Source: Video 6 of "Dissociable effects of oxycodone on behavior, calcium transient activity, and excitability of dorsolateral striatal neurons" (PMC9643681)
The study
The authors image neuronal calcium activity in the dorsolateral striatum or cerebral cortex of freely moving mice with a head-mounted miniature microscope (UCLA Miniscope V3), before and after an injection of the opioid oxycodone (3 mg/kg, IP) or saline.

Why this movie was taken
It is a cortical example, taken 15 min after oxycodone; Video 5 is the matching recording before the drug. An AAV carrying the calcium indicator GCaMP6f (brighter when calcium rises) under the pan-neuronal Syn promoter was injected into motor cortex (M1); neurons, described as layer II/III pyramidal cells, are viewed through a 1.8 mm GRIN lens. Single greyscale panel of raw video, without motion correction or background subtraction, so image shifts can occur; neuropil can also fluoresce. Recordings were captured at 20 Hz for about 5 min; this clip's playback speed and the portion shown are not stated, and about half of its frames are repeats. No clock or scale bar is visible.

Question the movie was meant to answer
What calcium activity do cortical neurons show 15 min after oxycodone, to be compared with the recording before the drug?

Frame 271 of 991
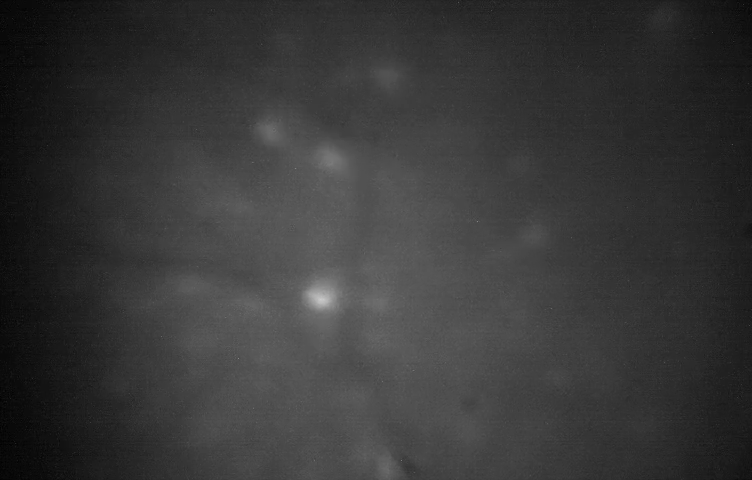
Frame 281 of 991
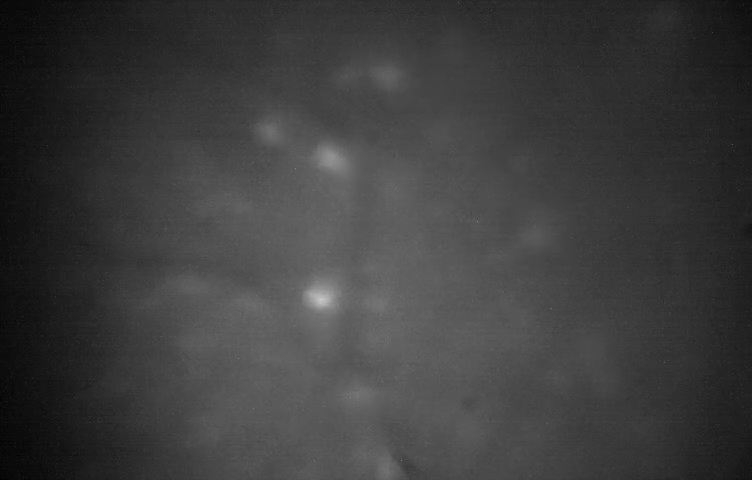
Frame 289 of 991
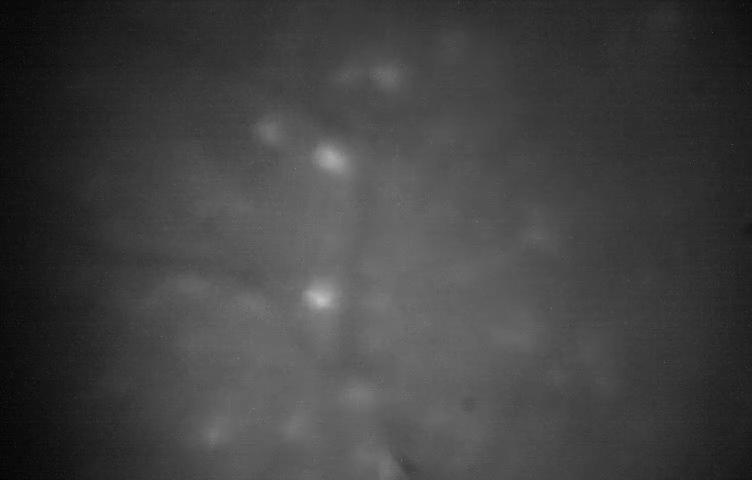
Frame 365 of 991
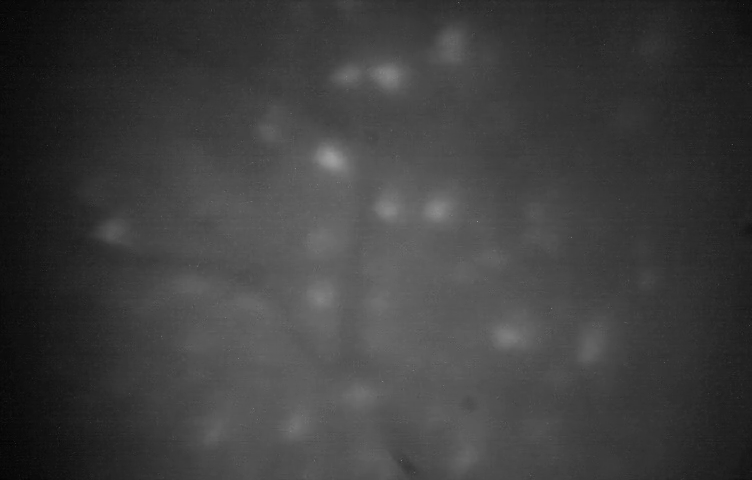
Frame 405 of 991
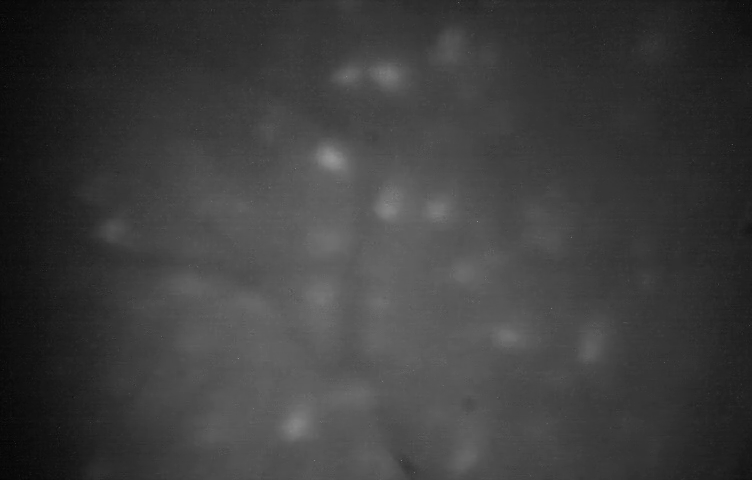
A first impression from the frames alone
A candidate early ensemble is bright around transitions and fades when the population joins. The lower-vessel cell is the brightest source at 255-289 and 783-793, then fades as most other cells light up (340-407, 849-901). The upper-left neighbour behaves similarly: it is lit at 255-312, faint by 365-407, briefly lit inside the second lull (595), among the first to return (736-764), dim by 877-901 and back at 962 as the bout wanes. The notes treated these cells separately. Inference: they may share drive linked to the start or end of a state, or be suppressed by inhibition once many neurons fire. Both are also visible in the opening bout (lower-vessel cell in frame 1, upper-left neighbour in frame 29) while the central pair is bright, so the opposition is not strict.

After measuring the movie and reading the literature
Two early-firing cortical cells, fading at ordinary calcium rates
Two motor-cortex cells light up early in the two waves of activity whose start is filmed and fade while others join, but neither they nor most other cells fade faster when the crowd is switching on, so the fade shows no silencing, and the pair fire together too rarely to be called a team.

The decisive tests of cause, alignment to behaviour and manipulation of inhibition, cannot be run on this clip. What can be tested is whether these cells fade abnormally and whether they act together.

The reader saw something real. The lower-vessel cell (L) rises from about frame 229, peaks near 277 and fades through 365-405; it rises again near 751-761 and fades by 849-901. The upper-left cell (U) rises at about 249, fades by 405, blinks at 595, returns at 719 and again near 950. Sampled frames shift by no more than 0.4 px and are not saturated. An unexplained 8% brightness step at 901-903 does not create these patterns.

The suppression reading predicts faster fading as the population rises. Among 24 cells with measurable falls under both conditions, only 2 faded faster during a population rise; 22 faded more slowly, including U (tau 132 against 37 frames). L had no falls during population decline; its tau was 56 frames whether the population was rising or flat, and 57.7 and 58.1 in the two bouts. Against this, L faded faster in bout 1 (tau about 39-42), when the population was high, so its decay is not one fixed constant. Calcium decay with tapering firing is sufficient; inhibition that quietly ended firing is not excluded. The apparent opposition arises because later cells rise while early ones decay: zero-lag coupling is positive for both (0.11, 0.30) and unexceptional among 47 traces.

Nor are they convincingly an ensemble. Their correlation is 0.74, but U is the best of 46 partners, one pair in ten does as well, the order reverses between bouts, and at most 2 of U's 6 rises pair closely with an L rise.

What remains is that both are early in 2 of 2 bouts whose start is filmed. Four of 35 cells are in the earliest 8 both times, against 1.8 expected (p=0.06; 0.19 after dropping U's touching neighbour). Onset order is weakly preserved (rho 0.30-0.39) and peak order more so (0.48). This is a hint only. The pre-drug movie cannot help: it has no such bouts, U is silent, and L has no secure match.

In the text and figures examined, the paper analyses cell counts and transient frequency, not order or ensembles. It reports equal cortical frequency in movement and non-movement after oxycodone, so calling the bouts movement is an assumption. Nearest known is the spread of population coupling in rat motor cortex, with premotor assemblies in mouse. Conclusion: sound observation, ordinary explanation, low interest.

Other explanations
(1) Shared early ensemble with common drive (about 10%). For: U is L's best partner, r=0.74, circular-shift p=0.036. Against: best of 46 partners chosen after the fact; 9.8% of all pairs reach 0.74; the order reverses (L first by 12 frames in bout 2, U first by 42 in bout 3); U rises 6 times (~17, 241, 589, 711, 747, 945) and L twice (~225, 751), so at most 2 of U's 6 rises pair closely with an L rise.
(2) Lateral inhibition once many cells fire (about 5%). Against: 22 of 24 cells fade more slowly, not faster, during population rise; zero-lag coupling positive; both cells visible in bout 1 with others on. L's faster bout-1 fade under a high population is weakly for it. Firing could still be stopped by inhibition without changing decay.
(3) Artefact: neuropil, drift, exposure (about 5% for the main events). L is a ~25 px soma with peak contrast 60; uncorrected traces show the same events; no drift. Neuropil may slow apparent decay rates.
(4) Movement-onset or offset cells: untestable, no behaviour is synchronised to this clip.

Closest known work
Nearest opened: PMC6450901 (opened in part): motor cortex of freely moving rats holds strongly and weakly population-coupled neurons, some negatively coupled; weakly coupled ones relate more to movement. Same: a spread of coupling in motor cortex, where L and U sit at the low-to-middle positive part. Differs: spikes, rats, long recordings, no bout leads. Left as new: only two named cells early in two oxycodone bouts.
PMC4451462 (opened in part): mouse M1 layer 5B neurons enhanced or suppressed in movement; layer 2/3 rates unchanged. Differs: layer, method; no lead-then-fade.
PMC6557893 (opened in part): head-mounted imaging reports premotor assemblies before movement in mouse motor cortex. Differs: movement-aligned, no opioid.
PMC5383702 (opened in part): M1 layer 5 population calcium precedes movement by ~136 ms; no single cells.
Not opened, search listing only: PMC13333928, ensembles tied to burst or suppression under isoflurane; PMC13540613, reproducible temporal order in prefrontal ensembles.

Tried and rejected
Circular-shift count of early-and-fading cells: 9 observed against null mean 16 (p 0.99). This meets the reader's own refutation rule, but the null breaks bout structure and favours such counts, so I give it little weight. 
Video 5 as same-cell control for L: source ~10 px off, dropped, with its decay times (tau ~6-84 with a free baseline, 45 with fixed baseline). 
My first-draft wording that decay is wholly independent of the population: narrowed after a check, since U and most of 24 cells fade more slowly during population rise and L faded faster in bout 1. 
Comparison with end-of-bout decay of other cells (tau 25-108, mostly 25-50): L at 58 is no faster than most, but cells differ, so within-cell comparison is preferred. 
Striatal Videos 2 and 4: a ~3% field-mean fluctuation in one and a blank frame in the other; not a test.

